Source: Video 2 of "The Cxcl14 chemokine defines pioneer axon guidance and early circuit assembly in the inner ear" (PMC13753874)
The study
The authors use live imaging, cell ablation and gene manipulation in zebrafish embryos to study how neurons of the statoacoustic ganglion (SAG), which serves the inner ear, wire up beside the otic vesicle and the neighbouring lateral line ganglia.

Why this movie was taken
It is part of the basic description of axons from early SAG neurons that the authors call pioneers; no gene manipulation is stated. It is a single-panel greyscale confocal time-lapse of a live, anaesthetised embryo. The signal is neurod1:eGFP, as stated for the related figure, which labels sensory neurons and their axons. The caption gives 22 to 24.5 hours post-fertilization and one frame about every 16 min, but the printed clock runs from 00:00:00 to 06:00:12, so the exact stage range is unsure. Scale bar 20 µm. Red arrowheads, where present, were added by the authors. The image area shifts within a black border.

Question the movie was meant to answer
How do the shape and extent of these axons change over time?

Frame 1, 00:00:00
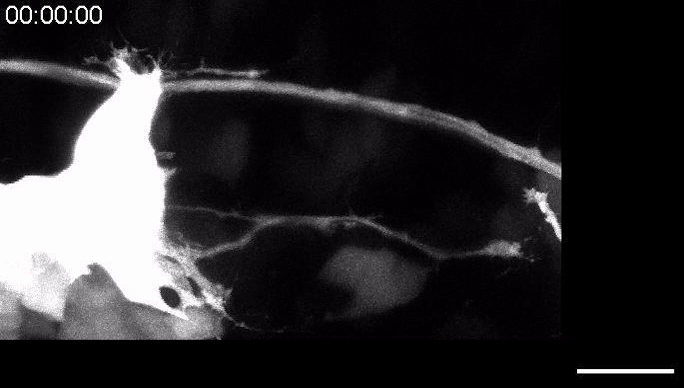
The statoacoustic ganglion (SAG) is built mostly from neuroblasts that leave the otic epithelium, but a small set of pioneer SAG neurons settles first, does not come from the otic placode, and gathers the later neuroblasts (PMC10651105). SAG neurons come to link inner-ear hair cells with the hindbrain, and the neighbouring lateral line ganglia send their own central axons there. The first axons to extend must find a path without an older axon to follow. Their growth cones sample the surroundings with actin-based filopodia, while microtubules consolidate the shaft behind; later axons can then fasciculate along it. The movie asks how these early axons change in reach and shape.

Outgrowth is already under way. Densely packed neurod1:eGFP neurons form a ganglionic mass, probably SAG with adjoining anterior lateral line neurons, too bright to resolve single cells. Two thin processes leave it and join into one slender fascicle that reaches about 75 µm from the ganglion, probably toward the posterior side of the otic vesicle. It ends in a swollen growth cone with fine filopodia, as expected of an axon still exploring. Shorter, branched processes probe from the ganglion's lower corner.

At its opposite end, the ganglion narrows to a filopodia-rich tip at a smooth, established tract, probably a hindbrain sensory fascicle, and one thin axon with its own growth cone runs alongside. Beyond the long axon's tip, about 10 µm away, lies another bright, spiky process, probably from the posterior lateral line ganglion. Whether the two will meet is still open.

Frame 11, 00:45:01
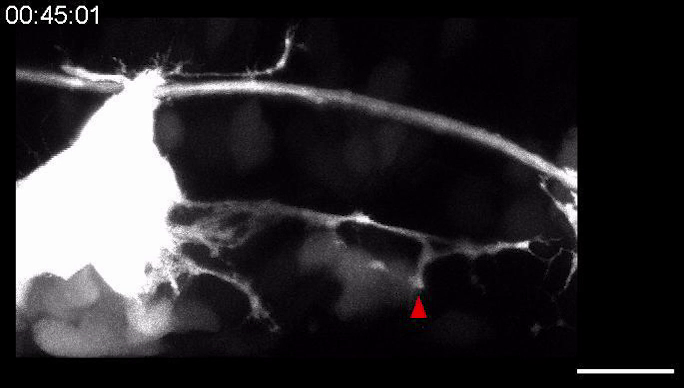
The long pioneer axon has switched from simple advance to branching and local exploration. Its main growth cone gains little net ground, but splays by 30 min and then sends looping filopodia across the gap. These reach or overlap the spiky process beyond, which has itself branched and reached the tract; a projection cannot prove contact. Behind the tip, a side branch present by 15 min persists and ends in a swelling about 9 µm from the shaft (arrowhead), beside a weakly neurod1:eGFP-positive cell, possibly a young neuroblast. Its persistence suggests that microtubules have entered an actin-rich protrusion and stabilised it.

Near the ganglion, the two thin roots have become a thicker meshwork, probably as more neurites follow the pioneer, while the shorter lower process has consolidated.

At the tract, the thin axon has turned sharply away and another process now extends the opposite way, so the central arbor is spreading in both directions, as sensory afferents commonly do in the hindbrain.

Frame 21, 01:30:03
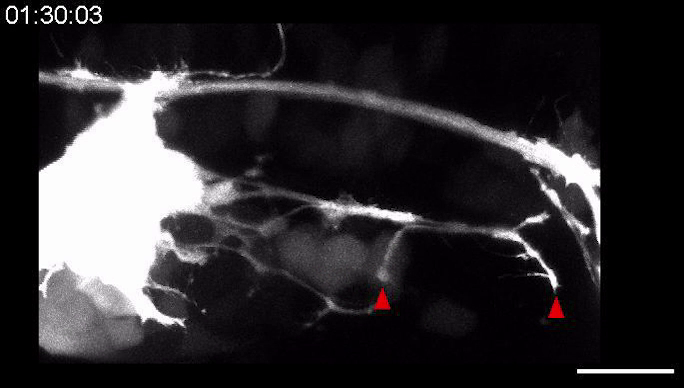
The pioneer axon is converting exploration into an arbor, adding branches rather than forward reach. Its side branch splits by 01:00, then keeps only the limb pointing back toward the ganglion, over the weakly labelled cells; the other tip is gone by 01:15. So the branch shaft is stable while its tip is still being selected. The leading growth cone swells, then forks by 01:30: one arm stays short, the other turns away from the tract for about 14 µm, trailing filopodia. Probably actin protrusions compete and microtubules consolidate the winners. The earlier reach toward the neighbouring process has left no visible lasting link.

The lower process grows about 20 µm, forks, and ends near the side branch, so it may join the same territory. Near the ganglion the meshwork resolves into several strands, and the mid-shaft brightens, fitting followers fasciculating, though a travelling swelling is possible. New spiky neurites emerge from the ganglion's lower corner, and fibres thicken at the tract's far end.

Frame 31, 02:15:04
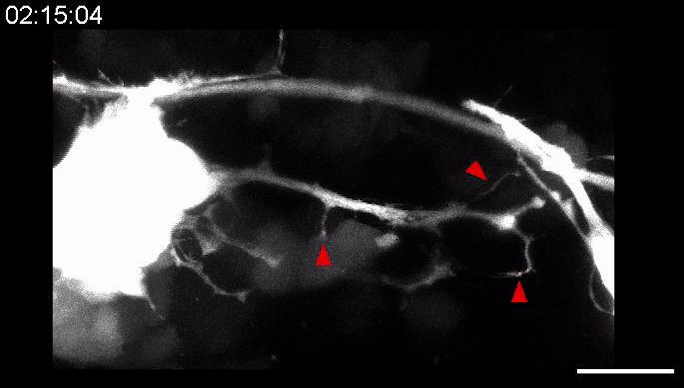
The pioneer axon is remodelling its arbor rather than simply adding to it. The arm that turned away from the tract has pulled back by 01:45, while the opposing arm advances and overlaps the neighbouring process at 02:00. By 02:15 that tip is blunt and a few micrometres short again, but a fine side filament spans about 11 µm toward the same process and persists from 02:00. Any contact therefore still looks exploratory. A thin hooked branch now occupies the territory the lost arm gave up.

The older side branch, which I took to be stabilised, thins and is gone by 02:15, leaving a swelling off the shaft; its microtubules were probably dismantled, if they had entered. A new branch nearer the ganglion has lasted since 01:45.

The weakly neurod1:eGFP-positive cells and the ganglion are drawing together beneath the axon: the cells' far edge, about 50 µm from the ganglion at 00:45, is now about 34 µm away, through shifts of both. This fits neuroblasts coalescing around pioneer neurons, as known in the SAG (PMC10651105), though tissue movement could contribute.

Near the ganglion, the separate roots have gathered into one bundle, fitting neurites zippering together by adhesion. The lower process has lost its visible continuity, through retraction or leaving the imaged depth. Meanwhile, bright fibres from the neighbouring group, probably lateral line afferents, advance roughly 10 µm along the tract toward this ganglion.

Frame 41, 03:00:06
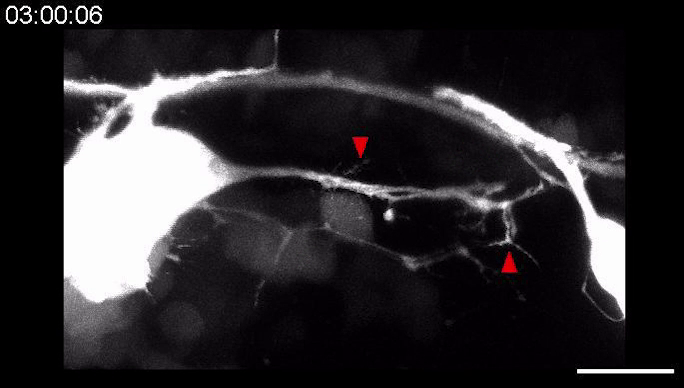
The pioneer axon is keeping a persistent trunk while its side branches and tips turn over. The arm facing the neighbouring group overlaps its fine process at 02:30, withdraws a few micrometres by 02:45 and touches or overlaps it again at 03:00, so this is still repeated sampling, not a proven stable link. The fine side filament breaks up and is gone, as is the branch nearer the ganglion; new filopodia sprout from the opposite side of the shaft. The hooked branch instead thickens into a growth cone, swells at its tip, then forks into fine filopodia, probably as actin-driven searching resumes from a partly consolidated shaft. The lost side branch's swelling has rounded up, possibly a retraction bulb or shed fragment.

The lower process again runs unbroken from the ganglion past the weakly labelled cells, ending near the hooked branch. Its earlier gap therefore more likely reflected imaging depth than wholesale retraction, though regrowth is possible. Short neurites at the ganglion's lower corner have mostly withdrawn.

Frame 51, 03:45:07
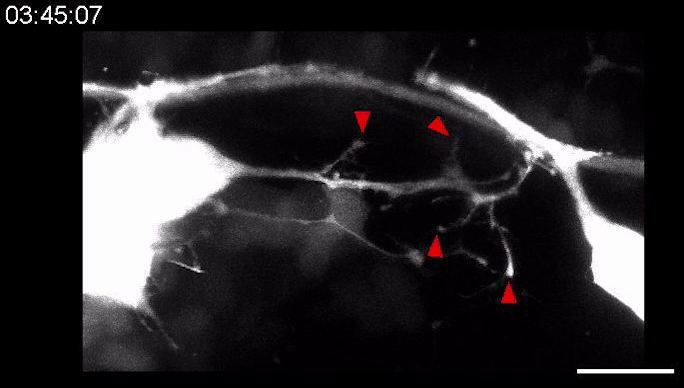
The pioneer axon is turning exploration into a more persistent, multi-armed arbor. The arm facing the neighbouring group, which I had called repeated sampling, meets or overlaps its process in every frame from 03:00 to 03:45 and thickens. That favours adhesion and consolidation, though overlap in a projection cannot prove contact or fusion.

The hooked branch keeps extending, from roughly 9 to 14 µm, with a bright tip trailing fine filaments. By 03:30 a second limb has appeared beside it, pointing back toward the ganglion. On the tract-facing side, one tentative filopodium has become a branch about 9 µm long with a forked tip, and by 03:45 another rises from a broad base farther out. Actin probably starts these limbs, and microtubule entry may decide which last.

The lost side branch's rounded swelling disappears between 03:30 and 03:45, by resorption, clearance or leaving the imaged depth. The lower process persists, now with a strand rising past the weakly labelled cell toward the main shaft.

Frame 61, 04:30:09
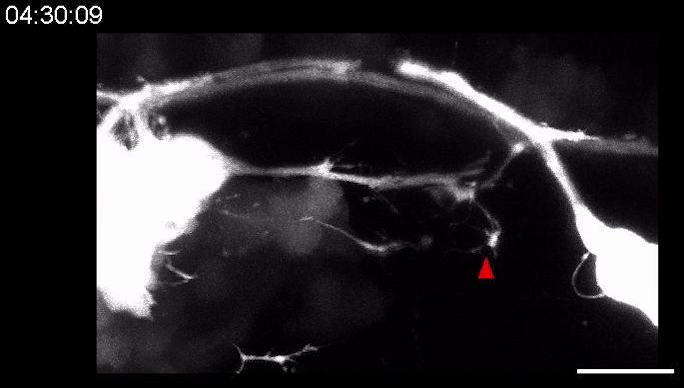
The pioneer axon is pruning its arbor while keeping the arm that reaches the neighbouring group. Both tract-facing branches are still present at 04:15, one shortened and the other faint; by 04:30 they are reduced to low filopodia. The backward-pointing limb is no longer distinct, and the hooked branch has shortened from about 15 to 10 µm, ending in a compact tip with looping filaments. My "more persistent, multi-armed arbor" was therefore premature: these side limbs last tens of minutes, probably because few gain stable microtubules or adhesions.

By contrast, the arm meeting or overlapping the neighbouring process now persists through 04:30. It has straightened and thinned, which suggests tension on an attached end, though the projection still cannot prove contact.

Along the tract, a bright strand from this ganglion's side now ends only about 8–10 µm from the neighbouring group's advancing fibres, so the two sets of central axons are converging there as well.

Elsewhere, a neurite at the ganglion's lower corner, short since 03:15 and about 9 µm long at 04:00, reaches almost 30 µm by 04:15 and carries a branched growth cone that advances roughly 5 µm more by 04:30. So large a jump probably includes entry into the imaged depth. The neighbouring ganglion's looped neurite, visible since 02:15 and flattened against the ganglion at 03:45, bows out again.

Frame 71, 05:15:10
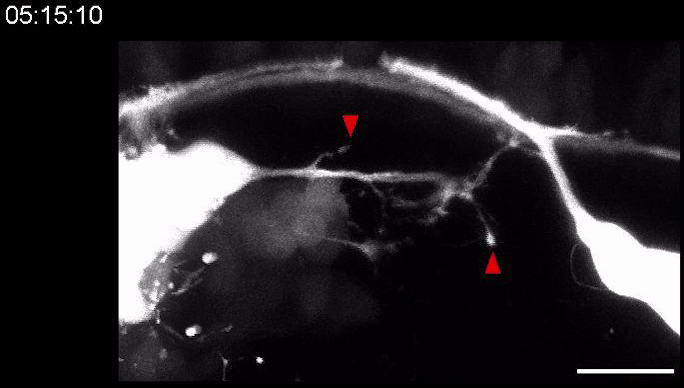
The pioneer axon keeps its trunk and the arm facing the neighbouring group while its other branches keep sampling. The hooked branch lengthens from about 11 to 19 µm by 04:45, then shortens to roughly 12 µm by 05:00, ending in a compact bright tip, probably because its new segment lacked adhesion or stable microtubules. Two thin tract-facing filopodia arise by 04:45; one, about 9 µm long and beaded, remains. On the opposite side, fine branches thread toward the lower process, whose splayed tip now lies close to them, though connection is unproven.

The arm still meets or overlaps the neighbouring process, but by 05:15 it is thicker and less taut, weakening my tension argument.

At the ganglion's lower corner, the branched process collapses to a stub with bright beads, while ring-like and rounded neurod1:eGFP-positive bodies appear nearby. They may be dying-cell fragments, some perhaps engulfed by phagocytes; the reporter alone cannot distinguish these.

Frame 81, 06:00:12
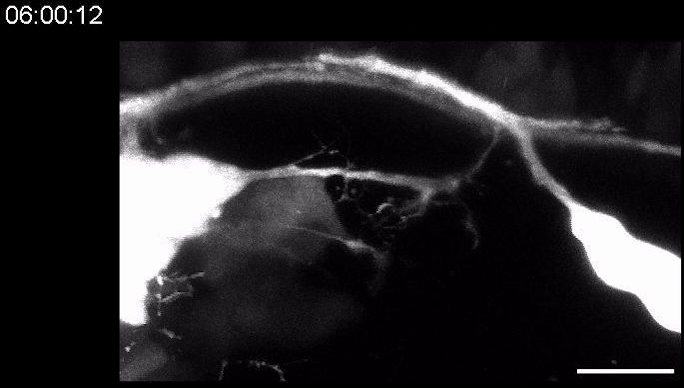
The pioneer axon ends the movie with one maintained trunk and arm, while its other branches keep remodelling. The arm now runs as a smooth, thin strand into the neighbouring group's fibres at the tract, favouring adhesion or fasciculation; the projection still cannot prove contact. The hooked branch loses its bright tip, forks and fades to a beaded curl, probably as its cytoskeleton dismantles. One tract-facing branch instead persists and forks, and fine looped branches still sample toward the lower process.

Along the tract, the neighbouring group's bright fibres close a gap of roughly 8 µm and overlap fibres from this ganglion's side by 05:45. Their opposite limb becomes a bright bundle about 16 µm long by 05:30 and 20 µm by 06:00. Faint filaments already lay along much of this stretch at 05:15, and the limb's base shifts toward this ganglion, so consolidation contributes as well as new reach.

Beneath the trunk, the weakly neurod1:eGFP-positive cells now form a continuous mass with the ganglion, filling the dark space that separated them at the start. They are probably neuroblasts joining the SAG beside the pioneer axons.

At the ganglion's lower corner, neurites branch again while the large rounded bodies dim and vanish by 05:45. That would fit clearance with GFP quenched in acidic phagosomes, but leaving the imaged depth is equally possible.

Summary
Neurons of the SAG and probably adjoining lateral line send axons into territory without an obvious older fibre. Growth cones and filopodia sample it, and supported processes are kept. At 00:00 one slender pioneer fascicle already reached about 75 µm and ended in a growth cone. From 00:45 to 02:15 it branched more than it advanced; an early side branch lasted nearly two hours, then vanished. Near the ganglion, separate roots gathered into one bundle by 02:15, probably by zippering and added neurites.

The arm facing the neighbouring group, probably posterior lateral line, touched or overlapped its process intermittently until about 03:00 and in later sampled frames thereafter. Meanwhile, hooked, tract-facing and lower branches grew, forked and shrank over tens of minutes. By 06:00 a trunk and smooth arm joined the two territories in projection. Along the tract, fibres from both ganglia converged and overlapped by 05:45. Beneath the trunk, weakly neurod1:eGFP-positive cells and the ganglion drew together into one mass. Adhesion and microtubule entry probably select surviving branches, but neither was labelled.

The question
The axons change from a long, thin, sparsely branched process to a bundled trunk with a changing arbor and one maintained arm. Extent does not simply increase: the reach from the ganglion's edge to the farthest tip facing the neighbouring group is roughly 74 µm at 00:00, 68 µm at 03:00 and 60 µm at 06:00. The trunk short of its terminal branches shrinks from about 57 µm at 03:00 to 44 µm at 06:00. Much of this is not retraction: the ganglion and its root bundle occupy more of the path, and the neighbouring fibres come nearer. Side branches reach about 10–20 µm, then often retract (01:30, 03:00, 04:30, 06:00).

The movie answers shape clearly but extent only partly. It follows one embryo in projection, bundles hide individual axons, depth changes hide processes, and the clock (6 h) disagrees with the caption (2.5 h).

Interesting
First, the arm toward the neighbouring group outlasts the other branches. It may be stabilised by adhesion to those axons. Persistence is clear. Contact is likely, because the caption of the study's Video 6 names contacts between SAG and posterior lateral line axons; it also says they disassemble from 26 to 33.5 hours, so the link may be a temporary bridge. Two-colour single-axon labelling, higher-resolution imaging and ablation of the neighbouring ganglion would test it.

Second, the ganglion's edge and the neighbouring fibres' junction with the tract come closer, from about 70 µm at 03:00 to roughly 55 µm at 06:00. Tissue growth, ganglion movement or axonal tension could do this. I am fairly sure of the narrowing, but not its cause, and tilt could contribute. Tracking nuclei in three dimensions and cutting the axon by laser would separate these.

Third, the weakly neurod1:eGFP-positive cells start apart from the ganglion, their far edge about 55 µm from it, and end continuous with it, that edge about 20 µm away. They are probably neuroblasts joining the SAG: pioneer SAG neurons gather incoming neuroblasts, and ablating them disrupts neuroblast migration (PMC10651105), and the caption of the study's Video 3 describes neuroblasts crawling along pioneer axons at 30–36 hours. The convergence is clear; whether these cells use the axon here is not, since part of the shift is the ganglion's own growth and depth shifts could reveal cells. Photoconverting the cells, then ablating pioneers, would test it.

